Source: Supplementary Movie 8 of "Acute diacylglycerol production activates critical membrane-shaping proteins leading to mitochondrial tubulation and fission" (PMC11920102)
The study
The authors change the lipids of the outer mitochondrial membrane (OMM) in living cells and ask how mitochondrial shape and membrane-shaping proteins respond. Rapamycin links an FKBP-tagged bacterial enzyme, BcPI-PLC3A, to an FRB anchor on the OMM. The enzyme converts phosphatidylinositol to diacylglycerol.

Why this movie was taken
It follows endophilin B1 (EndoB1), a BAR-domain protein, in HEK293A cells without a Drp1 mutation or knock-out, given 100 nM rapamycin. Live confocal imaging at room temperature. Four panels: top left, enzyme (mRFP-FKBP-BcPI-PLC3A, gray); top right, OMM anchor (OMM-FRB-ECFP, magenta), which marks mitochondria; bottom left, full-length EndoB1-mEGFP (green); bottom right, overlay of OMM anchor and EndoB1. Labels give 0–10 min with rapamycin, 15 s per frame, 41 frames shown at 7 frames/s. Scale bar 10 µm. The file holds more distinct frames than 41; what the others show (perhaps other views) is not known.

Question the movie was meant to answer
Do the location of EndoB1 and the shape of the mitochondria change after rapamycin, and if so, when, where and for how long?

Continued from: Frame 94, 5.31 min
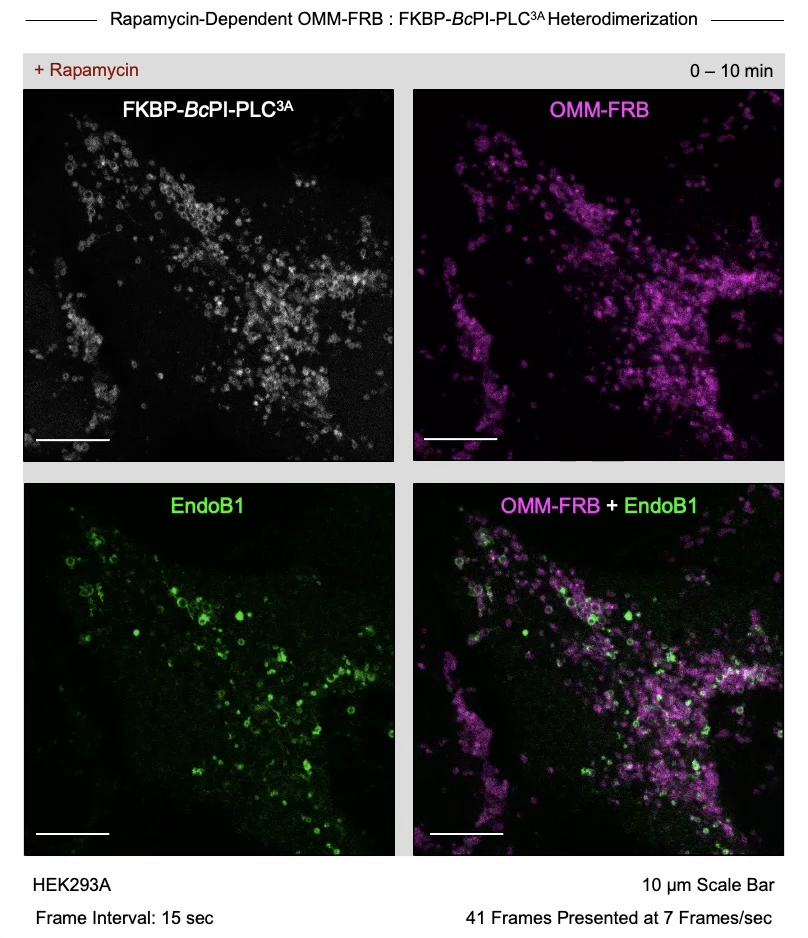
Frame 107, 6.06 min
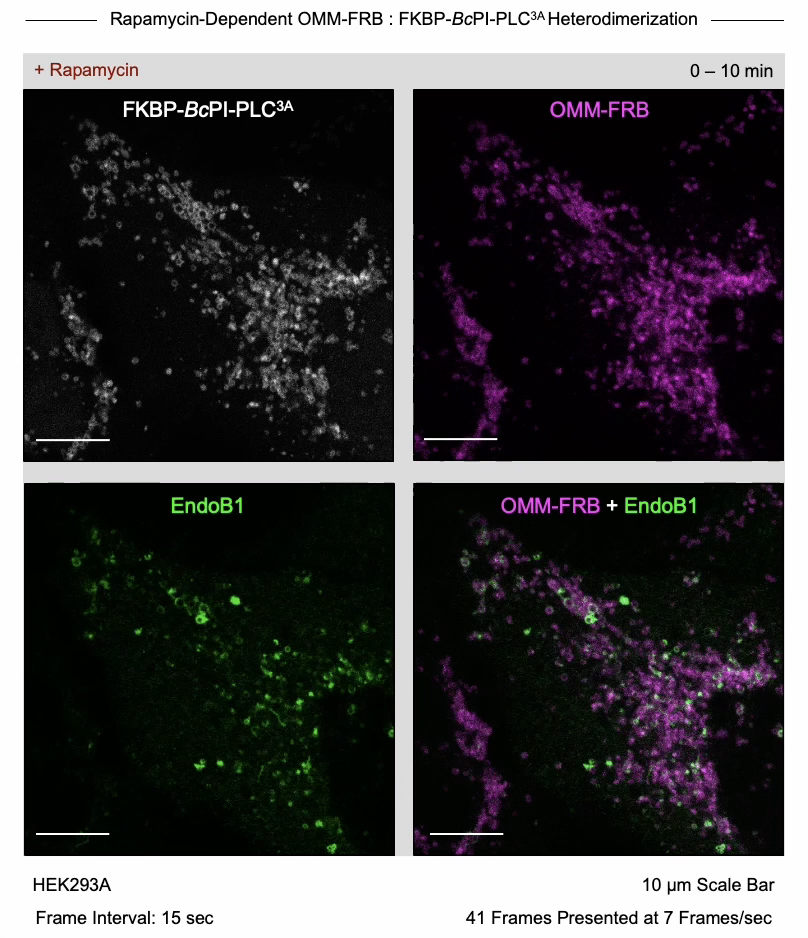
EndoB1 is now changing slowly, holding several stable sites while its total assembled amount barely alters. Along the side arm of the interior network, the chain of bright EndoB1 patches weakens only slightly and stays plainly visible, with BcPI-PLC3A still bound beneath it. Slow exchange, small shifts in local curvature or lipid packing, or focus drift could all account for so small a change.

The large marginal focus, the ringed cluster at the inner end of the extension's bundle and the focus in mitochondria-poor cytoplasm persist throughout. The last of these sits on clear enzyme and anchor, so it probably marks an isolated mitochondrion. Some assemblies are thus slow to exchange or disassemble, or keep being replenished. The fine thread in the interior network also persists from step to step, so a narrow tubule can last for most of a minute.

Mitochondria remain mostly rounded and enzyme-lined. At the end, a thin strand carrying both enzyme and anchor runs from the bundle toward the interior. It shows that narrow outer-membrane connections, or aligned small mitochondria, can exist without strong EndoB1, but one strand is not network recovery.

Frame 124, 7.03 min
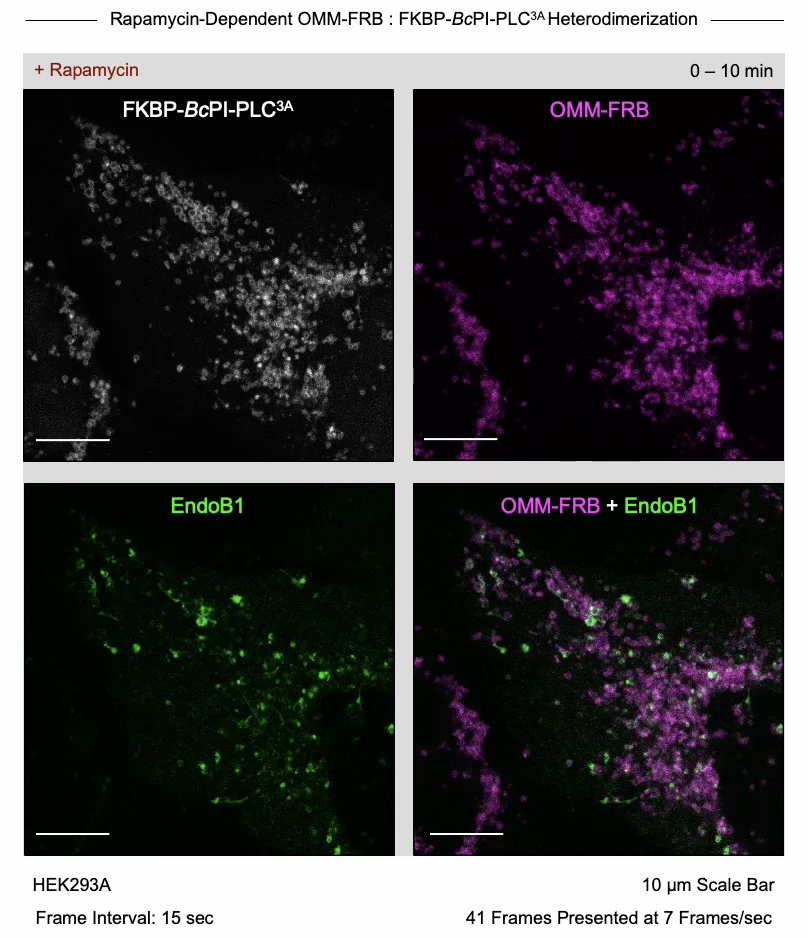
EndoB1 is again building thin, tailed structures, adding to the fine thread that persists for most of this interval in the interior network. From mid-interval, a thread grows clearer along the lower margin of that network and persists, ending in brighter spots. Shorter tails appear on a focus beside the extension and, briefly, below the side arm. Foci and threads thus seem to be linked states: EndoB1 may cluster on a small mitochondrion or membrane patch from which a narrow tubule is pulled by motors or drawn out as the mitochondrion moves. The tails themselves carry little anchor, as a very thin tubule would, so their continuity with the mitochondrion remains unproven.

The chain along the side arm first holds, then thins clearly in the last two steps, although BcPI-PLC3A stays bound there. Bound enzyme is therefore not enough to hold EndoB1 in place, although focus drift could contribute. The large marginal focus and the ringed cluster at the bundle's inner end persist, but one of the pair of foci in mitochondria-poor cytoplasm dims by nearly half, so not all compact assemblies are long-lived.

The enzyme-bearing strand near the bundle is no longer evident, through retraction, breakage or focus drift. BcPI-PLC3A still outlines rounded mitochondria, many with little EndoB1, in both cells.

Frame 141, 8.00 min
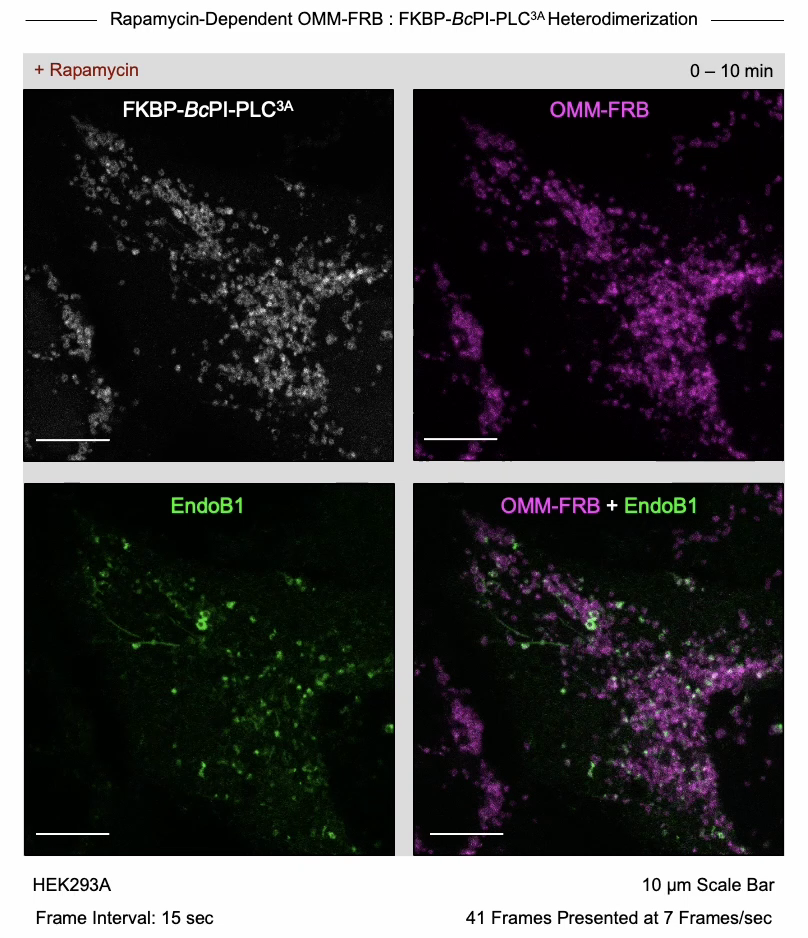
EndoB1 is now converting a compact cluster into long threads. Beside the extension, two neighbouring foci give way within a few steps to one larger focus with a short tail, probably by merging. That focus holds clear enzyme and anchor, so it probably sits on a small mitochondrion. A second arm then appears on the inward side, and by the end the focus has shrunk while a thin thread runs through it and another curves toward the extension's tip. This strengthens the idea that foci and threads are linked: a membrane reservoir and its EndoB1 may be drawn out, perhaps by motors. Faint enzyme strands near these threads, with little anchor, favour tubules of outer membrane too thin to carry much of either marker, although continuity with the mitochondrion is not resolved.

Elsewhere, the thread below the interior network shortens early and disappears, and the large marginal focus shrinks, so neither is as stable as it seemed. The cluster at the bundle's inner end persists and resolves into adjoining rings, consistent with EndoB1 coating rounded mitochondria. BcPI-PLC3A stays bound and mitochondria stay rounded in both cells, so this remodelling restores no network.

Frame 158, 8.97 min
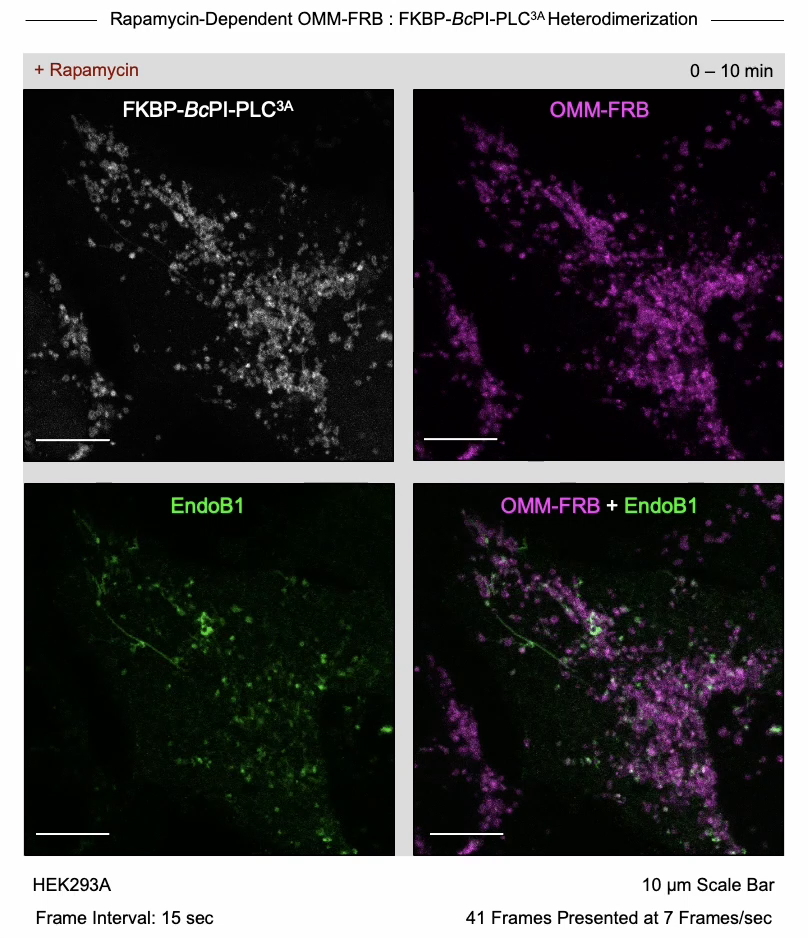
EndoB1 is now consolidating one long, smooth thread as the focus beside it dwindles. Over several steps the inward arm fades and the focus shrinks to a small branched knot on the thread, while the curved thread along the extension's margin becomes clearer and longer, reaching about 12 µm. This is probably because the reservoir's membrane and EndoB1 are drawn into it. BcPI-PLC3A faintly follows the same path, at about a tenth of the level on mitochondria, and the anchor follows it more weakly still. This strengthens the case for a tubule of outer membrane too thin to carry much of either marker, though continuity with a mitochondrion is still unresolved.

At the bundle's inner end, the EndoB1 cluster persists but its adjoining rings become more compact and irregular, and the large marginal focus continues to fade. BcPI-PLC3A-bound mitochondria remain rounded in both cells.

Beyond the upper margin, the mitochondria that hold only traces of enzyme keep one elongated chain, which shortens from about 6 to 4 µm as one end separates. Their neighbours are short pieces. They are therefore a partial comparison: with far less enzyme, some elongated form survives.

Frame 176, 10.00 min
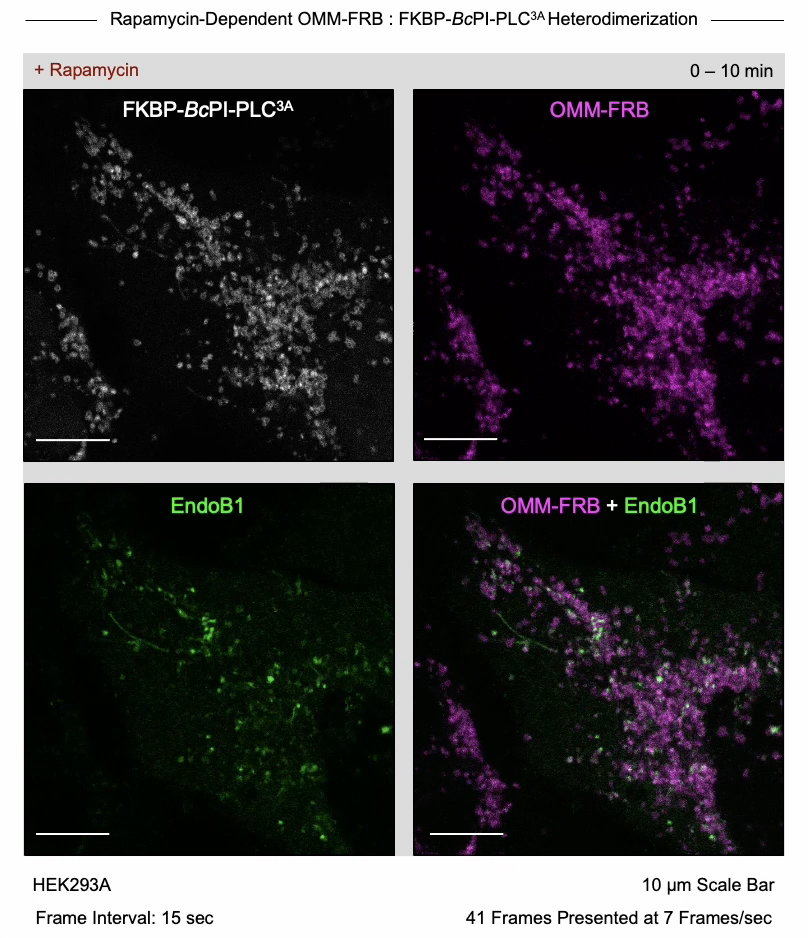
EndoB1 is still remodelling as the recording ends, while the mitochondrial shape change holds. The long thread along the extension's margin persists but shortens from about 12 to 9–10 µm, losing a little of its inner end, and dims in the last step. BcPI-PLC3A still faintly follows it, with weaker anchor. The branched knot on it becomes a faint spot beside it. The tubule may be retracting or shedding EndoB1, though its inner end could have left focus. At the bundle's inner end, the EndoB1 cluster breaks from a ring-like assembly into several adjoining foci. A bright focus arises early at the upper edge of the interior network and lasts, so new assembly continues.

BcPI-PLC3A stays bound and mitochondria remain small, rounded bodies in both cells. Across the movie, enzyme capture came first, then rounding, then EndoB1 clustering; neither cell recovers tubules within 10 min. Sustained enzyme binding thus accompanies a lasting shape change but shifting EndoB1 assemblies. Whether EndoB1 is needed for the rounding cannot be judged without removing it.

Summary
Rapamycin bridges cytosolic BcPI-PLC3A to an outer-membrane anchor, where the enzyme should convert phosphatidylinositol to diacylglycerol; the lipid itself is not imaged here. At 0 min, enzyme and EndoB1 are diffuse and mitochondria are thin, branched tubules. Enzyme traces mitochondria by 1.09 min. By 1.60 min mitochondria are rounding, and EndoB1 marks only a few threads and puncta. By 1.83 min EndoB1 has condensed into many foci and rods; its cytoplasmic haze falls by about 40% by 2.34 min, when the EndoB1-poor neighbouring cell also shows a few faint foci. Between about 2.8 and 4.3 min EndoB1 forms rings and crescents on some rounded mitochondria, alongside threads. Bright EndoB1 then shrinks to about half its peak extent by 10 min, while foci and threads keep turning over and a little haze returns. Enzyme stays bound and mitochondria stay round. Probably the lipid change alters outer-membrane packing, curvature or tension, which reshapes mitochondria and creates EndoB1 binding sites. Lasting rounding therefore does not require a lasting, continuous coat of tagged EndoB1.

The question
Yes, both change. Tubules round up by 1.60 min and do not recover by 10 min, in either cell. EndoB1 moves from cytoplasm to discrete sites mainly between 1.60 and 1.83 min, coats some mitochondria most clearly from about 3.5 to 4.3 min, and persists in weaker, shifting assemblies to the end. The order is clear (0, 1.09, 1.60, 1.83, 3.54 and 10.00 min). The file holds 41 distinct images 15 s apart, the rest being repeats, so true times are up to 0.25 min later than these labels. Where EndoB1 binds is mostly answered: about three quarters of foci early, and nearly nine tenths later, lie on enzyme-bearing mitochondria, most with clear anchor; the source of the threads is less certain. How long changes last beyond 10 min is not known. The movie cannot show cause: catalytically dead enzyme, rapamycin-only and EndoB1-loss controls are absent. Mitochondria beyond the upper margin, with only traces of enzyme, keep some elongated form, which favours a local enzyme effect. In a companion movie (Supplementary Movie 13), tethering EndoB1 itself to the outer membrane also shortens and clumps mitochondria, so EndoB1 could contribute to shape change even though it is not visibly needed for its onset here.

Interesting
First, EndoB1 partly leaves membranes while enzyme remains (3.54 versus 7.03 and 10.00 min). Overall EndoB1 signal falls only about 12%, so bleaching alone does not explain the loss of bright assemblies, and the returning haze argues for release. In a Drp1-lacking HeLa cell (Supplementary Movie 7), EndoB1 assemblies instead keep growing to 10 min. Fission by Drp1 may therefore consume the tubules EndoB1 binds, or a burst of diacylglycerol may fade. Moderate confidence; the cell types differ and focus drift matters. Test by imaging a diacylglycerol sensor with EndoB1, with and without Drp1, and measuring exchange by FRAP.

Second, long EndoB1 threads carry faint enzyme, about a tenth of the mitochondrial level, and weaker anchor (1.60, 8.97 and 10.00 min), and some grow from anchor-bearing foci (8.00 min). They are probably thin outer-membrane tubules, perhaps drawn out by motors. The authors' caption also describes transient outer-membrane constrictions and tubulations, and reports none when EndoB1 is simply tethered there, so the lipid change may be needed. Moderate to high confidence that the membrane bears enzyme, moderate for its source. Test with matrix and ER markers, correlative electron microscopy and nocodazole.

Third, EndoB1 takes only some of the enzyme-loaded mitochondria, often as one-sided patches (3.54 min). In a COS-7 companion (Supplementary Movie 2), a diacylglycerol probe likewise brightens on only some rounded mitochondria, so uneven lipid could set the pattern; local curvature or packing defects could seed assembly too. High confidence in the selectivity, low in the mechanism. Test with both probes in one cell and with amphipathic-helix or BAR mutants.

